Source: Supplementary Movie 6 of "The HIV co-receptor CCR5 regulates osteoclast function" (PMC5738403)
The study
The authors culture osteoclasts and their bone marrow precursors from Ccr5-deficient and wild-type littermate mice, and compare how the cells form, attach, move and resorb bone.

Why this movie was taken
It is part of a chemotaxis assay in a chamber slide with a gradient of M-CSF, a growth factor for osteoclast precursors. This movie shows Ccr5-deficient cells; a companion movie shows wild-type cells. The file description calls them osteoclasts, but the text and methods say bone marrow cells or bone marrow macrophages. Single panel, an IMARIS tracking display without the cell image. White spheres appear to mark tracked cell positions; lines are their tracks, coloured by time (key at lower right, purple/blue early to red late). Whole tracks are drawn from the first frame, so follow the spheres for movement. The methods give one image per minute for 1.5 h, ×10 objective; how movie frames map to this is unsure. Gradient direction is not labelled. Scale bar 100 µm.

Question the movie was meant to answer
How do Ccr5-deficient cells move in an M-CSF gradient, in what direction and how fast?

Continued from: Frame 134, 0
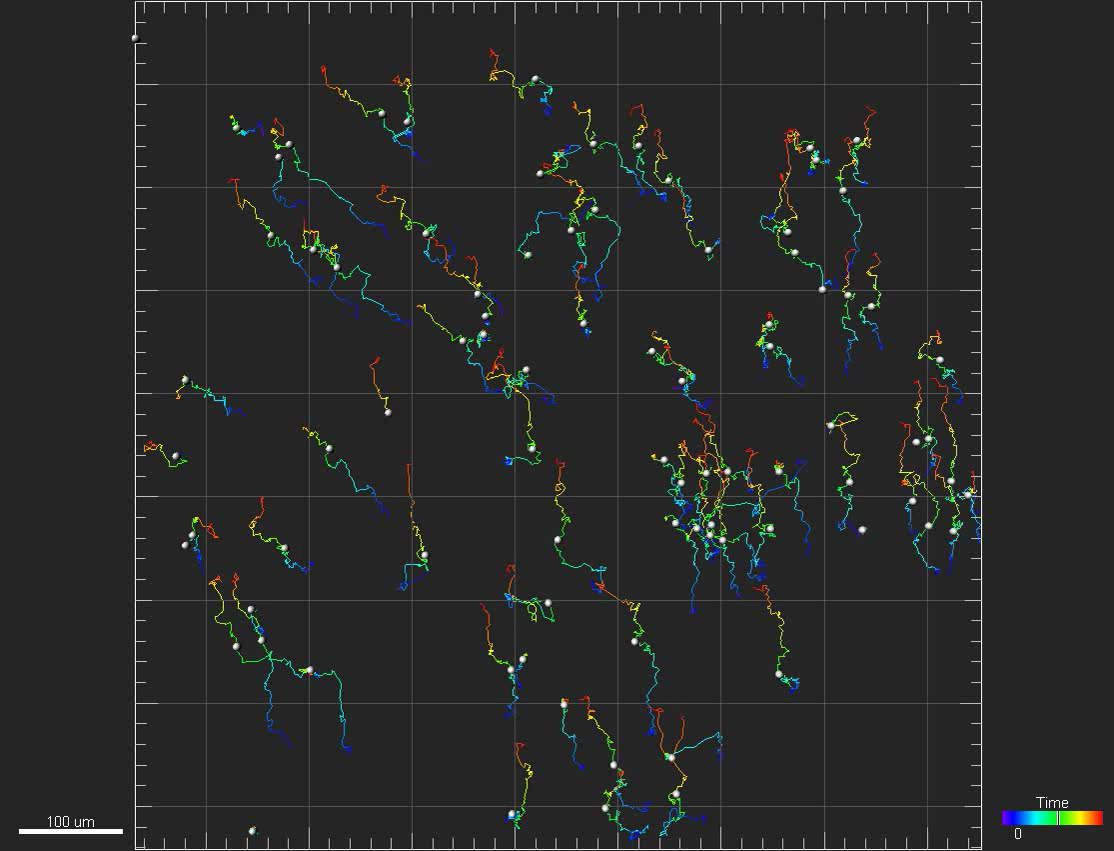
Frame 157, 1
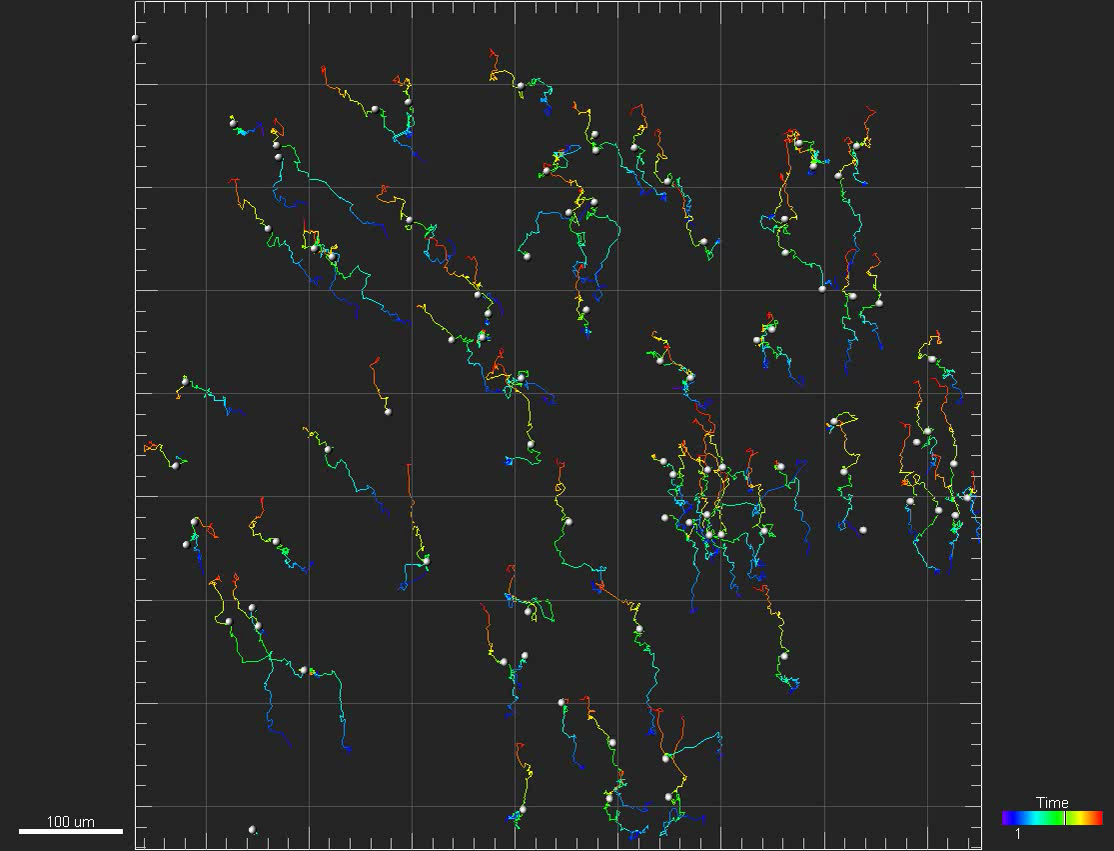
The Ccr5-deficient cells keep gaining along the shared heading, though at about half a micrometre per minute on average, slower than in the last interval; most clear movers gain about 8–20 µm over some 8 minutes. The longest clear run, about 25 µm by a cell near the side of the lower field, is well aligned, so at this later stage a persistent front can still follow the cue without CCR5. Cells at the field edge beyond the crowded group gain 15–18 µm, so the bias is not confined to one region.

Local polarity still overrides guidance in places. One looping cell slides about 20 µm sideways and slightly back, and one on the far side of the field does so by about 16 µm, probably because a lateral protrusion briefly won. The isolated parked cell still has not left, which fits delayed polarisation or strong adhesion.

The readout now says 1, having changed at about 56% of the key. If it counts completed hours, the whole key spans about 107 minutes, which fits one image per minute.

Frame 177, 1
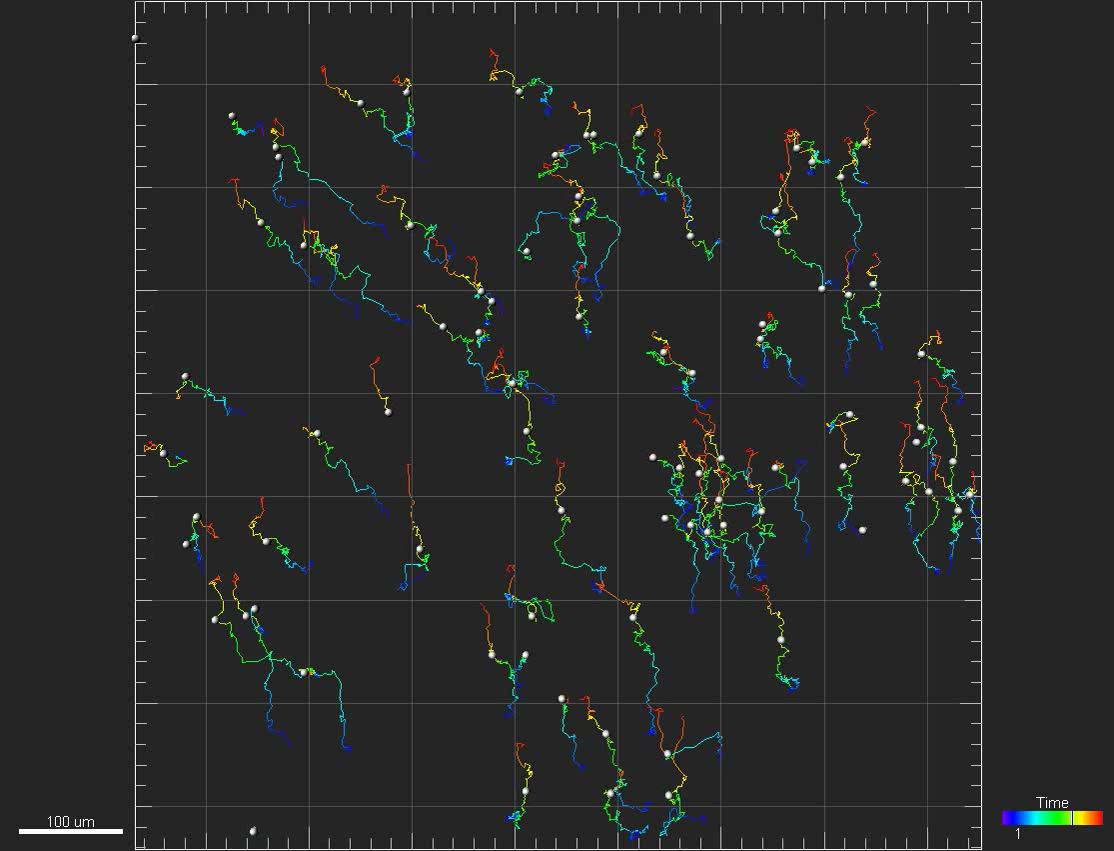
The Ccr5-deficient cells remain well steered, and the fastest are now also the best aligned. The longest clear runs, about 19–21 µm, belong to scattered cells that all advance along the shared heading, while most other movers gain 8–17 µm. With no burst beyond that range, these runs probably reflect steady renewal of a Rac-driven front on the cue side.

At the field edge beyond the crowded group, two cells advance about 20 µm while three close neighbours move less than 5 µm. Cells there presumably sense much the same M-CSF, so the split probably lies in adhesion or polarity rather than in the cue; a flow that moved only loosely attached cells would split them in the same way.

Off-axis moves are smaller: the cell on the looping path near that edge swings about 16 µm sideways, and a few others slip back 6–10 µm. The isolated parked cell still has not left, so motility without CCR5 remains uneven, although only the wild-type companion can show whether that is abnormal.

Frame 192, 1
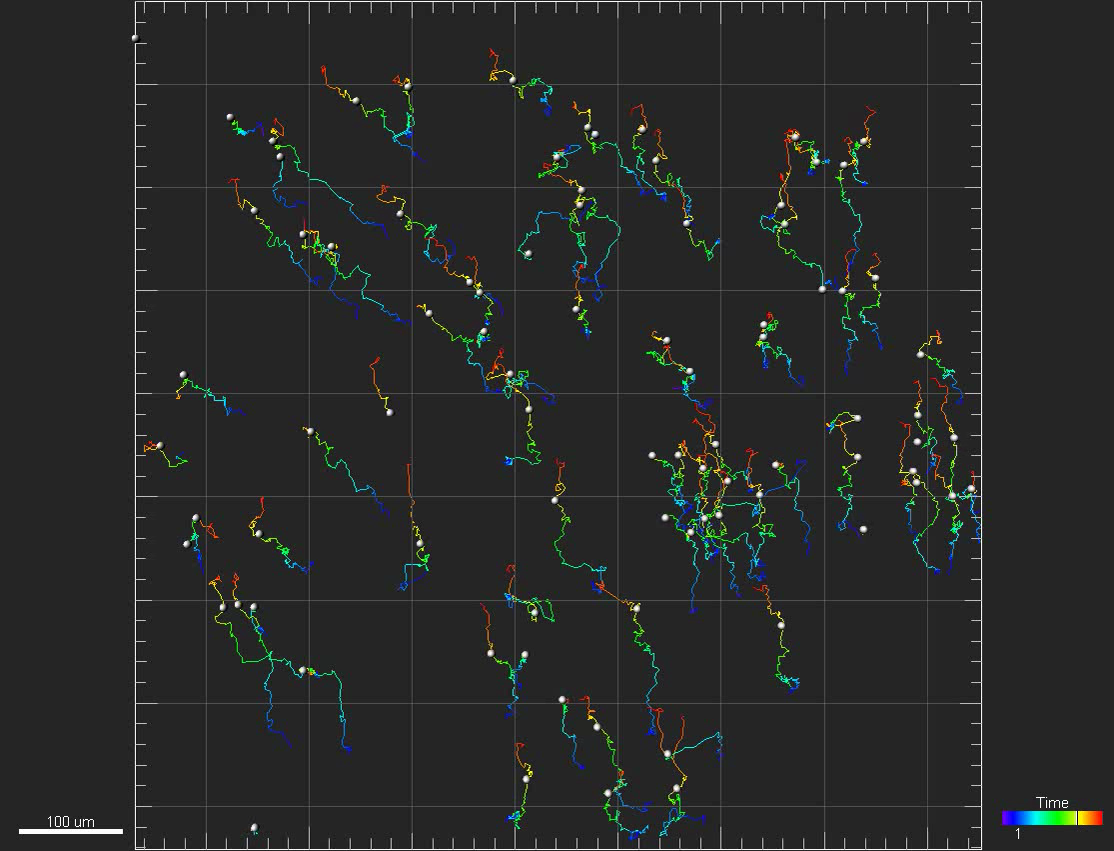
The Ccr5-deficient cells are advancing faster as a group, and reversals have become rare and small. Moving cells average about 1.3 µm/min along the heading, up from 0.8, and nearly every cell that shifts clearly does so forward, most by about 10–18 µm. The longest runs, 20–24 µm, belong to a cell at the edge beyond the crowded group, a cell inside that group and one well away from it. A front that keeps renewing on the cue side therefore seems possible without CCR5, in company or alone, probably through c-Fms signalling to Rac and actin.

Local influences still bend paths. Between the crowded group and that edge, one cell slides about 16 µm mainly sideways. Two edge cells that lay roughly 25 µm apart close to about 11 µm, near enough for their bodies to touch, though contact cannot be seen here.

The isolated cell at the base of a late-coded path still has not left, even as cells elsewhere advance, so departure and steering seem to be separately limited.

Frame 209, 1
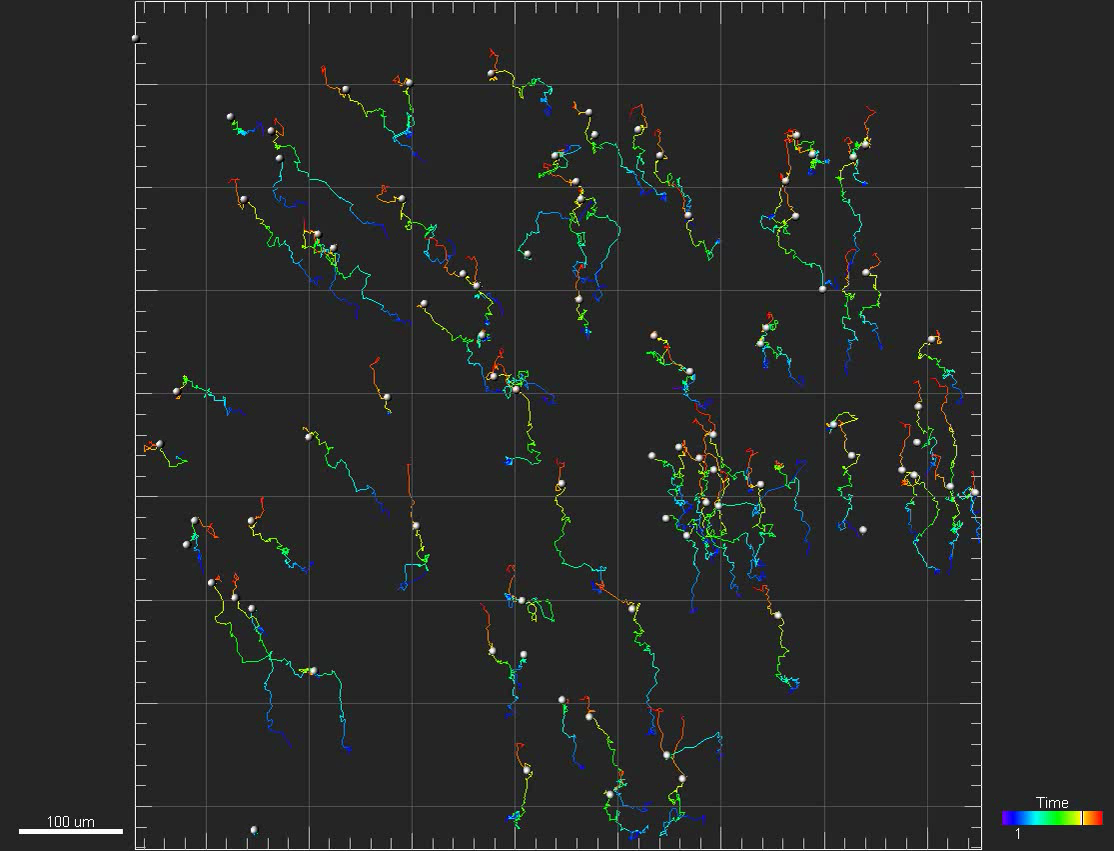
The long-parked, isolated Ccr5-deficient cell has finally left: it moves about 15 µm along the shared heading, onto its late-coded path. This supports delayed departure, and because its first sustained steps are well aligned, it could probably read the cue before it could move. Loosened adhesion or a Rac-driven front passing threshold might have released it, but neither is visible.

The population keeps its bias, with most movers gaining 8–17 µm. The longest aligned runs, about 23–26 µm, belong to well-separated cells. Lapses are larger again: a cell between the crowded group and the edge slides about 23 µm sideways, another far from it slides about 20 µm nearly sideways, and one on the far side retreats about 16 µm. The small reversals of the last interval were therefore temporary.

The two edge cells that had closed together remain about 13 µm apart, so any contact has not clearly driven them apart. A few positions vanish, probably from track gaps or endings.

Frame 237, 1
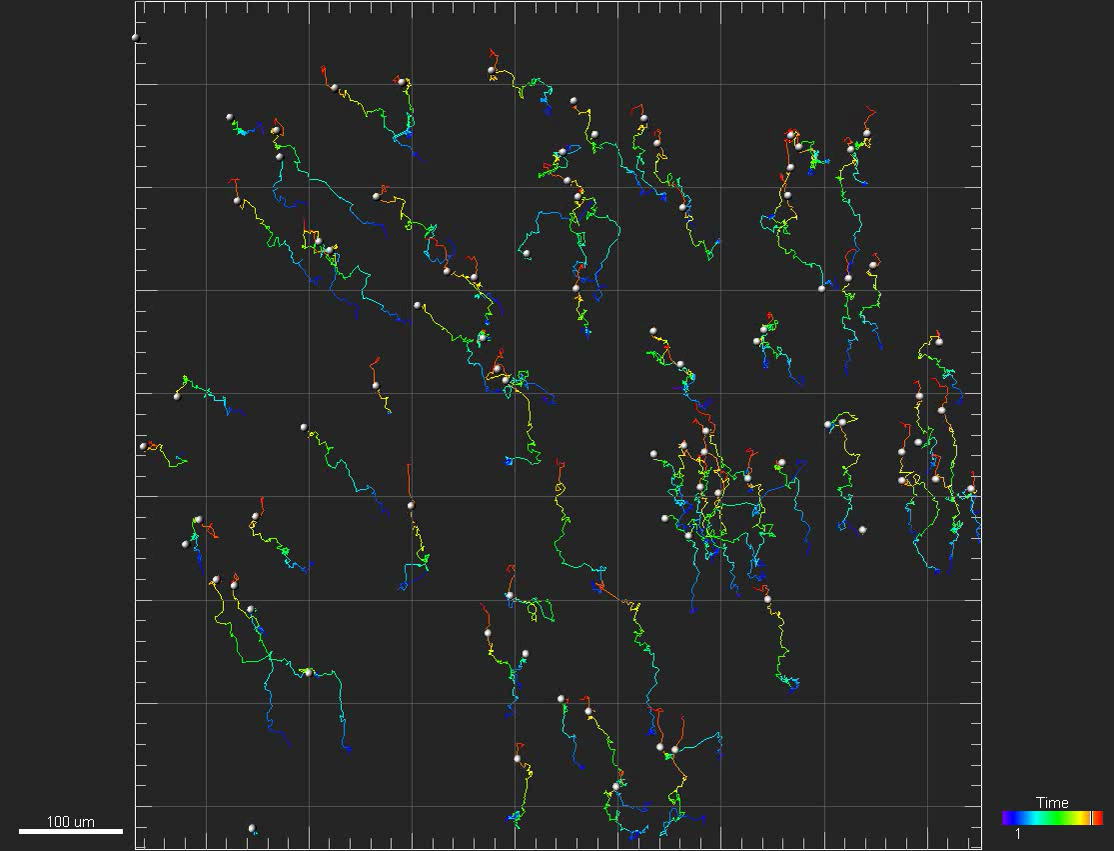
The isolated Ccr5-deficient cell that left late keeps going, adding about 15 µm diagonally along its path, so its departure was a lasting switch to motility rather than a brief shift. Probably, once its front formed, Rac-driven protrusion and rear retraction sustained each other.

The population pauses and then resumes. Over these 10 minutes forward progress first falls to about zero across the field, then recovers to about 1 µm/min, so most clear movers still finish 8–20 µm ahead and few reverse. Separate cells pausing together suggests a shared influence, perhaps in cue or flow. The longest aligned runs, about 29–33 µm, belong to a cell between the crowded group and the edge and to one in the lower cluster, each finishing about 15 µm from a slower neighbour; attraction between cells can't be excluded. On the diagonal paths one cell slides about 25 µm sideways.

The two close edge cells now separate to about 27 µm: one advances about 17 µm while the other slides 12 µm sideways. This weakens the idea of stable adhesion, and contact repulsion or simply different polarity could explain it. Some cells stay parked, and positions that vanish from continuing paths are probably tracking gaps.

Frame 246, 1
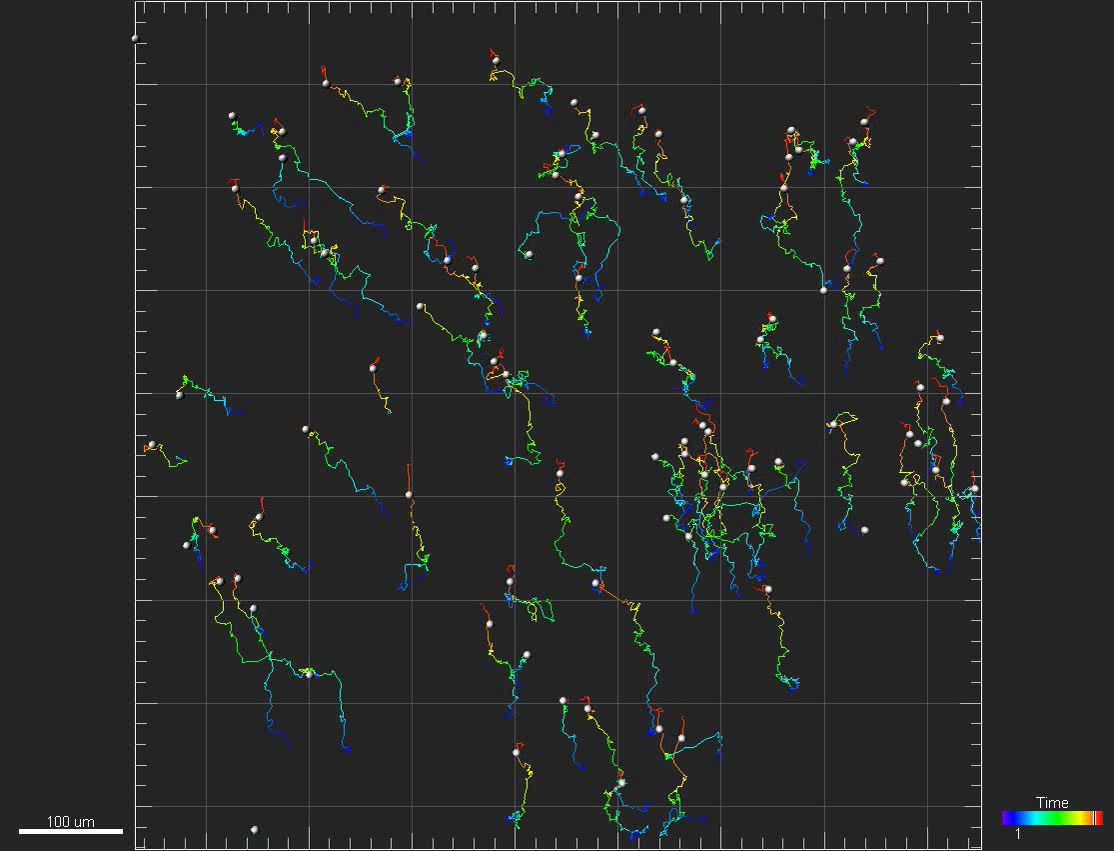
The Ccr5-deficient cells remain biased toward the shared heading near the end of tracking, with shorter steps: most clear movers gain about 8-14 µm and the longest runs reach about 18-21 µm. The time key's cursor advances only about 3%, so this need not mean slowing. The late-departing cell adds another 16 µm, supporting a lasting polarised state, probably maintained by coupled Rac-driven protrusion and myosin retraction.

Neighbours behave differently. In the crowded group, a trailing cell advances about 20 µm, ending roughly 8 µm behind the one ahead; two adjacent lower-field cells both advance but spread from about 14 to 23 µm apart. Probably each cell steers by its own front. Across the field, one cell still retreats diagonally by about 17 µm.

Many parked cells share a sideways shift of about 2 µm, suggesting slight drift, too small and wrongly directed to create the bias. Two positions reappear on existing paths, supporting tracking gaps; the straight link before one cannot prove a fast run.

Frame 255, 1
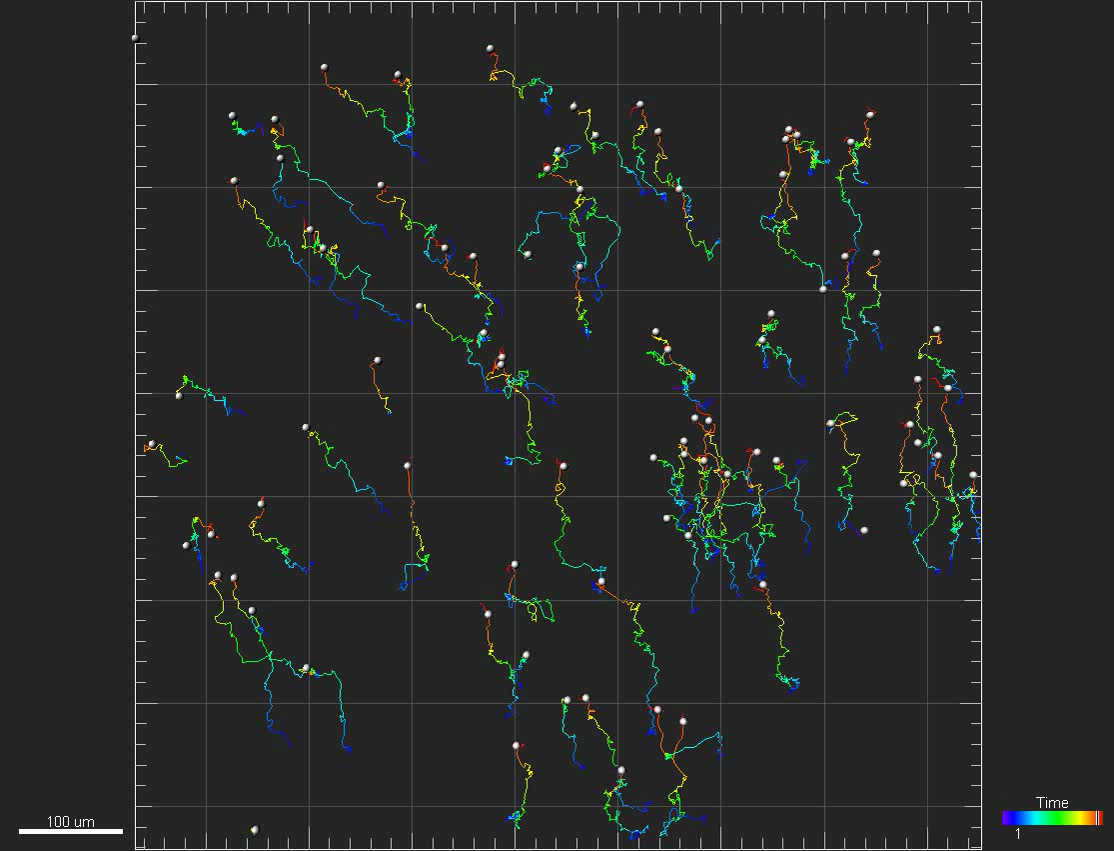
The Ccr5-deficient cells surge forward together: in about 3 minutes most clear movers gain about 8–15 µm along the shared heading, no clear reversal exceeds about 5 µm, and moving cells average a little over 2 µm/min forward, faster than in any earlier interval. Either c-Fms signalling is renewing Rac activity at existing fronts across the field, or a shared push such as flow is helping loosely attached cells along. The longest continuous runs, about 17–19 µm, belong to a lower-cluster cell and one between that cluster and the crowded group. An isolated cell shifts about 28 µm, but along a straight segment that may bridge a tracking gap.

At the far end of the field, two trailing cells close on a nearly stationary one, to within about 10 µm, probably because the leader stalled rather than attracted them. The late-departing cell slows to about 10 µm but still advances, so its polarity seems intact. Many others remain parked even during the surge, so motility stays uneven and the surge is not stage drift.

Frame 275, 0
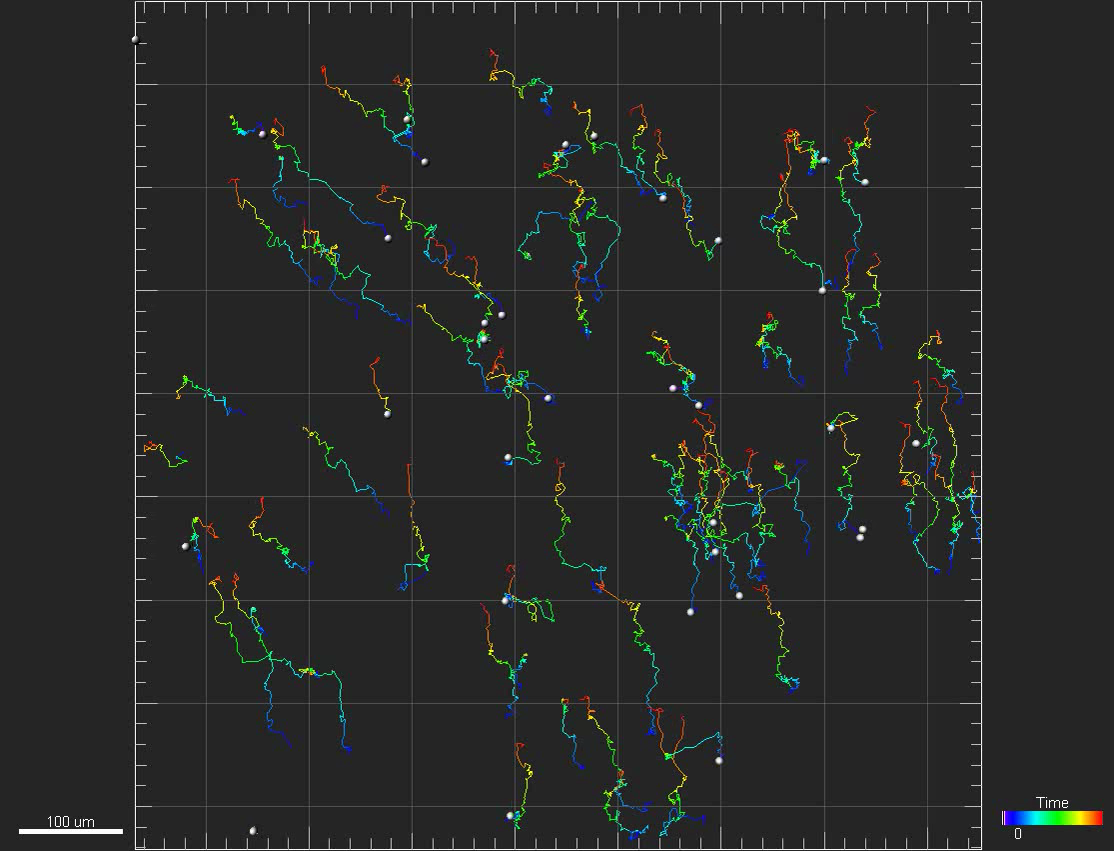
The Ccr5-deficient cells finish tracking still displaced along the shared heading; their apparent leap home is the movie restarting, not a retreat. Before the restart the group's advance fades: in about 6 minutes most cells shift only a few micrometres, mean forward progress drops to about 0.2 µm/min, and only about half of the clear movers go forward. One edge cell slides about 20 µm, mainly sideways, and another at the front of the crowded group moves obliquely forward by a similar amount. Local protrusions probably outcompete the cue when the shared drive weakens.

The restart shows the time key at zero, where only 33 positions are marked although over 80 cells were tracked before. Eleven of those 33 positions still have a cell within about 5 µm at the end, while other cells end tens of micrometres along the heading. The parked cells serve as landmarks: total drift was only a micrometre or two and cannot explain the bias. They may be firmly adherent, unpolarised or dead.

Directed motility therefore persists without CCR5, probably through c-Fms signalling, but is unevenly shared. Whether speed or steering is impaired needs the wild-type movie, and attraction to M-CSF needs the gradient's direction.

